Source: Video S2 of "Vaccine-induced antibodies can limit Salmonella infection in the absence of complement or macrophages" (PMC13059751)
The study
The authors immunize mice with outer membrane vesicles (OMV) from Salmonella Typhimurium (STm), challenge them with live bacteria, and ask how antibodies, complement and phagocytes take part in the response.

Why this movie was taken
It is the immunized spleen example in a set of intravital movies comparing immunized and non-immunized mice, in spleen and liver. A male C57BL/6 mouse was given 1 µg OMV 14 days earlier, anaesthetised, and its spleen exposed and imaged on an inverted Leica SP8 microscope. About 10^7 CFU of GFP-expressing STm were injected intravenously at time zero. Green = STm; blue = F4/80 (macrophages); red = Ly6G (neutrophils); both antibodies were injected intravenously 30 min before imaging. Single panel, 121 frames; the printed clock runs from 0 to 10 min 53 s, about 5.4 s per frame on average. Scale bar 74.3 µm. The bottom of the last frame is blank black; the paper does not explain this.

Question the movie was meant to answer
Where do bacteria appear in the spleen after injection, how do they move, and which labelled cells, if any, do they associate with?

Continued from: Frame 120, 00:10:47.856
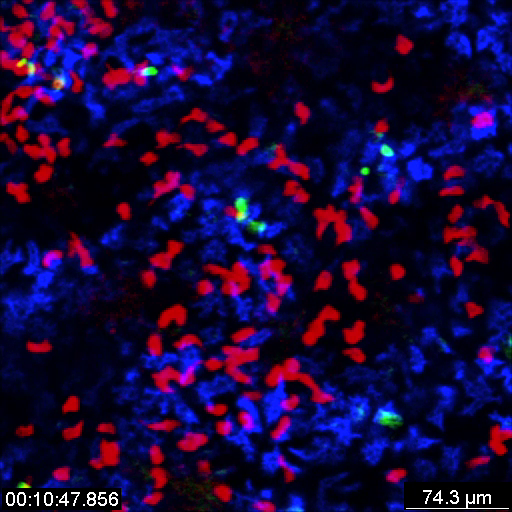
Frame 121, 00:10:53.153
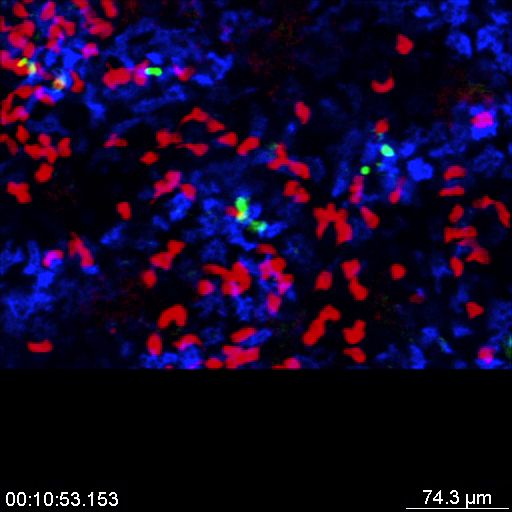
Retention of Salmonella holds through the last 5 seconds. The curved deposit and the bright body in the right-hand F4/80 network stay put relative to almost motionless tissue. The small body that jumped beside the latter is also stationary, which fits a tether that slipped and caught again.

The spot held just right of the upper-left cluster is less rigid. Its GFP reaches about 3 µm farther from the adjacent neutrophil and looks more elongated, with less F4/80 overlap, while neighbouring cells stay in place. Bacteria there may be swinging on a surface attachment, though tilt or focus could look similar. The lower macrophage deposit falls in the blank, probably unscanned part of the frame, so its fate is unknown.

Neutrophils do not converge. Overall, blood-borne bacteria lodged mainly in F4/80-rich red pulp, some firmly and some loosely, with local neutrophil contacts. Uptake, killing and any vaccine effect remain untested by this movie alone.

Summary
The splenic red pulp filters blood by letting it percolate past resident F4/80 macrophages. At time zero, Ly6G neutrophils were already lodged among these cells. *Salmonella* first appeared at 27 s, when three hazy sites lit up within one scan and stayed; sharp bacteria followed from 43 s. Some vanished within seconds, while others lodged, mostly in or beside F4/80-rich tissue. By 2:21, deposits above the central neutrophils and in the lower macrophage network had reached 20 to 25 µm, too fast for division. Main deposits then held, moving only with the tissue, while new bacteria kept lodging (about 6:43, 8:26 and 9:00).

One neutrophil crawled about 8 µm onto the curved deposit (3:43–5:05). Ly6G over that deposit peaked near 6:26 and fell back by 10:48, while its GFP area did not shrink, so contact was transient and removed nothing visible. Ly6G-positive area rose across the field but not within 30 µm of the three main deposits. Retention was incomplete: the lower deposit shed a tail (9:26–10:47), and a dim deposit released two bodies (from 8:48 and 10:09). Antibody and complement could assist binding; red-pulp clearance of pneumococcus needs both [PMC11900858]. Neither was visualised here, and engulfment and killing were not resolved.

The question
Bacteria appear at scattered red-pulp sites, mainly in or beside F4/80 networks (0:59, 3:10, 7:48, 10:53), with occasional signals in F4/80-poor areas. They pass transiently, drift slowly, slow to arrest (about 9:00), or stay fixed; free flow is undersampled at 5.4 s per frame.

F4/80 macrophages are the best-supported partners: from 2:21, in the central tissue followed throughout, 63 to 77% of GFP area overlaps F4/80, which covers about a fifth of the tissue. At the macrophage-neutrophil contact, bacteria stayed as the neutrophil withdrew (7:48). Neutrophils contact some bacteria, notably at the curved deposit and upper left, but overlap in one plane cannot show uptake.

The non-immunized spleen movie looks different. Its bacteria are more numerous (34 bodies against 11 near 10:45), smaller (median about 22 against 65 µm²), and mostly lie in F4/80-poor tissue. Larger, fewer, macrophage-associated deposits fit antibody-driven clumping and capture, but this is one mouse and one field each, and the immunized field also holds more F4/80 and Ly6G cells.

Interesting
Bacteria may ride on or inside an unlabelled cell. A GFP body drifted about 25 µm in 65 s through an F4/80-poor area, then became a crescent around a dark centre (3:10); a similar ring formed where it had passed (by 4:21). Confidence is low, since defocus could look similar. In human spleen, sinus-lining cells capture bacteria before macrophages do [PMC13421466]. Labelling monocytes, B cells, platelets and endothelium in fast z-stacks would test it.

Deposits shed pieces and slip (8:48–10:20), so some bacteria probably remain on the surface, held by weak links. Confidence is moderate for shedding, low for the bond. An antibody that reaches only extracellular bacteria, complement depletion and Fc- or complement-receptor blockade could test this.

Neutrophils become more irregular: median circularity falls from about 0.89 to 0.82. The same drop occurs in the non-immunized spleen (0.91 to 0.83), so vaccination is not required. Confidence is moderate for shape, low for cause: bacteria, surgery, anti-Ly6G or light could contribute. A saline-injected control would separate these.

